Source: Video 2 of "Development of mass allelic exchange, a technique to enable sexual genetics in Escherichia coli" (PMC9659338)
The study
The authors make unmarked hybrids between uropathogenic E. coli UTI89 (donor) and non-pathogenic MG1655 (recipient), and use them to look for genes behind traits that differ between the parents. One trait is formation of "pods", large intracellular bacterial aggregates, in cultured human bladder epithelial cells (line 5637) that are infected, treated with gentamycin to kill extracellular bacteria, then treated briefly with saponin.

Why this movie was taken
To test the chu (heme acquisition) operon. Five wells of a 96-well plate, left to right: UTI89; UTI89 dChu (chu deleted); VK9-57-11 (a hybrid clone); VK9-57-11 dChu; VK9-57-11 dChu/pChu (chu returned on a plasmid). Each disc is a montage of all fields covering one well. The grey-to-white signal is presumably bacterial GFP. Brightness is scaled identically everywhere (gamma 2.0), so bright areas can saturate. Red boxes mark one spot per well; their meaning is not stated for this movie. Printed clock in hours (zero point not stated, probably saponin treatment); scale bar 1 mm.

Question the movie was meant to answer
How does the bacterial signal in each well change over time, and does it differ between strains with and without chu?

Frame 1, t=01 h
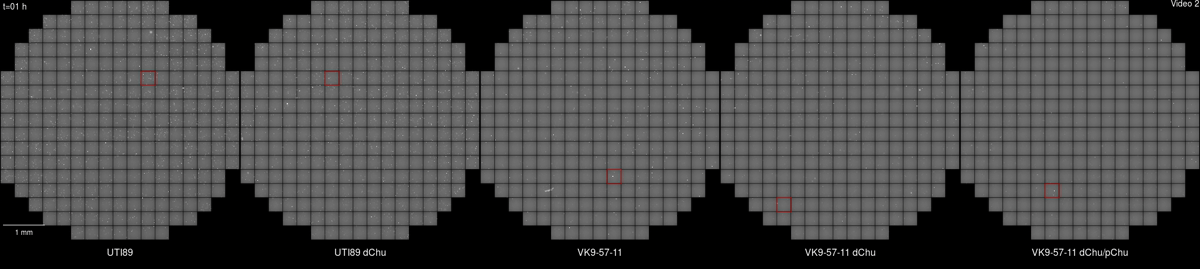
The system is a layer of human bladder epithelial cells carrying E. coli inside them. Uropathogenic strains typically enter such cells using FimH-tipped type 1 pili and are held in membrane vacuoles, where gentamycin, which enters host cells poorly, largely spares them. Saponin permeabilises cholesterol-rich membranes, so it probably helps vacuolar bacteria reach the cytosol, where they can multiply into pods. Growth there needs iron, which the host keeps bound in proteins and heme. The chu operon encodes the outer-membrane heme receptor ChuA plus transport and heme-handling proteins. In mouse bladder infections, chuA is strongly induced in intracellular communities, and its loss makes them smaller. The five strains test whether chu also limits growth here, with the plasmid as the rescue.

At 1 h the infection is at a low, scattered stage. In the UTI89 close-up many fields hold a few faint specks, presumably single bacteria or small clusters within cells, and no pod-like masses. UTI89 dChu looks similar, so deleting chu has not obviously reduced the starting bacteria. The three hybrid wells show fewer specks, perhaps reflecting poorer invasion, so they are best compared with each other. The even grey is background; host cells are not resolved, so intracellular location is inferred from the gentamycin treatment.

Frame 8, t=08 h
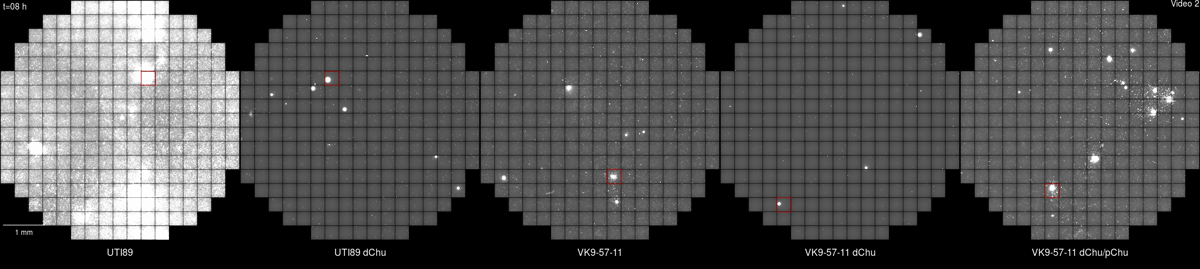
Between 1 and 8 h, UTI89 passes from scattered bacteria through pods to a bloom that fills its well. A few specks grow into compact foci, probably pods, by 3-4 h. From 5 h several turn ragged, and by 6 h the largest are 0.3-0.4 mm across, far wider than one host cell, so bacteria have probably burst out or entered neighbours. A diffuse signal then rises everywhere, roughly sevenfold an hour (display gamma undone), as expected of free bacteria doubling about every 20 minutes with pods still adding more.

UTI89 dChu forms a similar number of foci, about eight, but they stay small and mostly compact, with no well-wide rise. Its faint specks remain about as numerous once the general dimming of the well is allowed for, so most bacteria seem to persist without growing. Chu is therefore not essential for starting a focus, but appears important for how fast it expands and releases bacteria, plausibly through heme-iron supply.

The hybrids fit this: VK9-57-11 has about six foci with scatter beginning at 7-8 h, its dChu derivative about four smaller, compact ones, and pChu about sixteen, some ringed by specks. The plasmid strain exceeds its parent despite fewer specks at 1 h, perhaps through extra chu copies, though single wells could differ by chance.

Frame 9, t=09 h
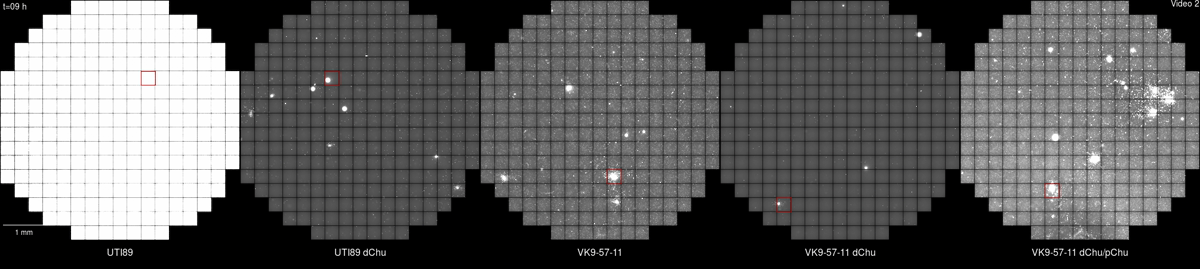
Bacteria carrying chu are now growing across whole wells, probably in the medium after escaping host cells. UTI89 saturates every field, so its further growth can no longer be measured. A few doublings could account for this: in rich medium E. coli can double in 20-30 minutes.

VK9-57-11 and the pChu strain seem to be entering the same phase later. Their signal rises well-wide, more strongly with pChu, while foci persist or enlarge and specks thicken around the pChu cluster. This suggests pods seed free bacteria that swim or drift before multiplying. One large pChu focus appears within the hour, perhaps a detached aggregate that settled rather than a pod grown in place.

UTI89 dChu keeps its compact foci with only slight extra scatter. VK9-57-11 dChu gains no diffuse signal, but its boxed focus, compact at 8 h, now has a halo of faint specks, so this pod has probably begun to release bacteria. Chu loss thus goes with delayed or absent spread in both backgrounds. Slower pod growth, poorer release or weaker growth outside could explain this, as could fewer starting foci in the hybrid.

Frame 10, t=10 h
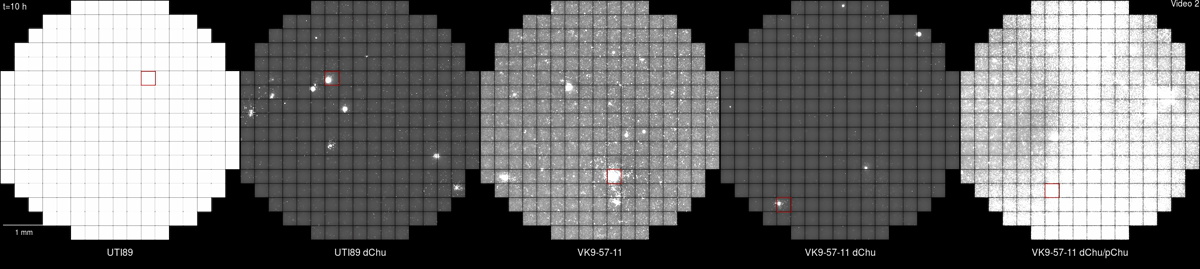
The complemented hybrid, VK9-57-11 dChu/pChu, has moved from focal growth to a well-wide bloom. Within an hour its signal rises to near saturation across most of the well, nearly swallowing its foci. The rise is strong up to about 1 mm from large foci and somewhat weaker beyond, on the side with few pods. Most of the gain probably comes from free bacteria already dispersed at 9 h, doubling at least about twice, with pods still adding more; uneven mixing or settling could also explain the patchiness.

VK9-57-11 follows about an hour behind: its diffuse signal rises roughly threefold, equally near and far from foci, and specks thicken around its largest focus, as expected if that pod is shedding bacteria. Its lag may reflect both fewer early foci and slower spread, because the pChu signal rose four- to fivefold over the previous hour.

In both dChu wells the diffuse signal stays flat. Several UTI89 dChu foci, most clearly near the well edges, turn ragged and gain satellite specks, and the boxed VK9-57-11 dChu focus sheds more. These bacteria are probably alive, multiplying and beginning to escape, but without a visible bloom. Restored spread with pChu supports chu loss as the cause in the hybrid.

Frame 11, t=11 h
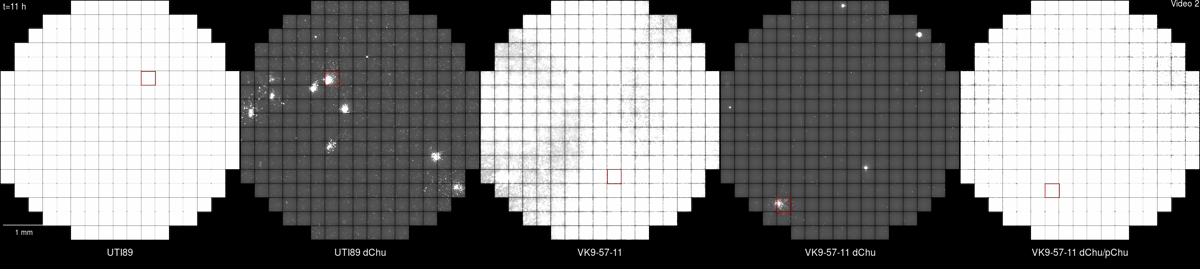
VK9-57-11 has now gone through the same well-wide bloom as the pChu strain, about an hour later. Its dispersed bacteria rise from an even mid-level signal to near saturation within the hour, swallowing the foci. Brightening is strong far from large foci too, so free bacteria doubling in the medium probably dominate, with dimmer patches where mixing or settling is uneven. Before saturating, its diffuse signal rose about threefold an hour, against four- to fivefold with pChu, so slower net growth or release as well as fewer early foci may explain its delay. The pChu well is now essentially saturated.

UTI89 dChu is changing as well: most of its foci are now large and ragged with satellite specks, especially in the group near the well edge. Specks also increase by more than half across the whole well, including far from foci, although the diffuse signal has barely risen. Bacteria are probably spilling from pods and beginning to disperse, so chu loss does not block release but delays it or slows growth afterwards. In VK9-57-11 dChu, mainly the boxed focus expands this way, and the rest of the well stays dark.

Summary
The system is a bladder epithelial layer carrying E. coli that survived gentamycin, presumably inside cells. Saponin probably opens vacuoles, letting bacteria reach the cytosol and grow into pods, with heme as one possible iron source. At 1 h all wells hold only faint specks, more in the two UTI89 wells than in the hybrids. UTI89 forms compact foci, probably pods, by 3-4 h; several turn ragged from 5 h, and a diffuse bloom starts at 6-7 h, fills the well by 8 h and saturates by 9 h. The other strains show discrete foci by 5-6 h, most numerous with pChu. The pChu hybrid begins its diffuse rise at 7-8 h and nears saturation at 10 h; VK9-57-11 begins at 8 h and follows at 11 h. These blooms brighten areas far from foci, so free bacteria probably multiply in the medium after escaping host cells, although a few extracellular survivors could also have seeded them. UTI89 dChu forms about as many foci as UTI89, but they stay small until they turn ragged at 10-11 h. By 12 h specks and a weak diffuse signal spread through its well, as in UTI89 at 6-7 h. In VK9-57-11 dChu about four foci stay compact except the boxed one, which sheds specks from 9 h; no bloom appears by 12 h.

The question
Some foci grow in every well, but only strains carrying chu fill their wells: UTI89 by 8 h, the pChu hybrid by 10 h and VK9-57-11 by 11 h. In UTI89, chu loss leaves focus number similar but makes foci smaller and delays spread by about five hours. In the hybrid, foci are smaller and somewhat fewer, and spread is absent by 12 h; pChu restores both growth and spread. The 4-8 h frames best show the focal stage, and 8-12 h the spread. The movie answers clearly for these five wells. It answers only partly as a general test, because each strain has one well, UTI89 dChu has no complement, saturation hides late rates, and intracellular location is not shown.

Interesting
1. Most UTI89 dChu specks neither grow nor disappear: their number stays about level from 1 to 8 h relative to the dimming background, while about eight become foci. Pod formation may therefore be a rare event, such as reaching the cytosol, with chu setting growth afterwards. Fairly sure of the numbers, unsure of the cause, since hourly images cannot follow single bacteria. Test: film every few minutes with a live/dead dye and a host membrane marker.

2. UTI89 dChu is late rather than blocked: foci turn ragged at 10-11 h and dispersed specks increase well-wide at 11-12 h. Slow pod growth could delay release, or bacteria could also grow slowly outside. Fairly sure of the delay, unsure which step causes it. Test: film longer, compare growth in conditioned medium with and without hemin or iron, and add gentamycin late to separate inside from outside growth.

3. The pChu strain blooms about an hour before VK9-57-11, despite fewer specks at 1 h. It has more foci by 8 h, and its diffuse signal rises four- to fivefold an hour against about threefold (display gamma undone). Extra chu copies could speed growth or release, or more pods could give a head start and a larger supply. Low confidence from single wells. Test: replicate wells with matched intracellular counts, an empty-vector control and single-copy chu.

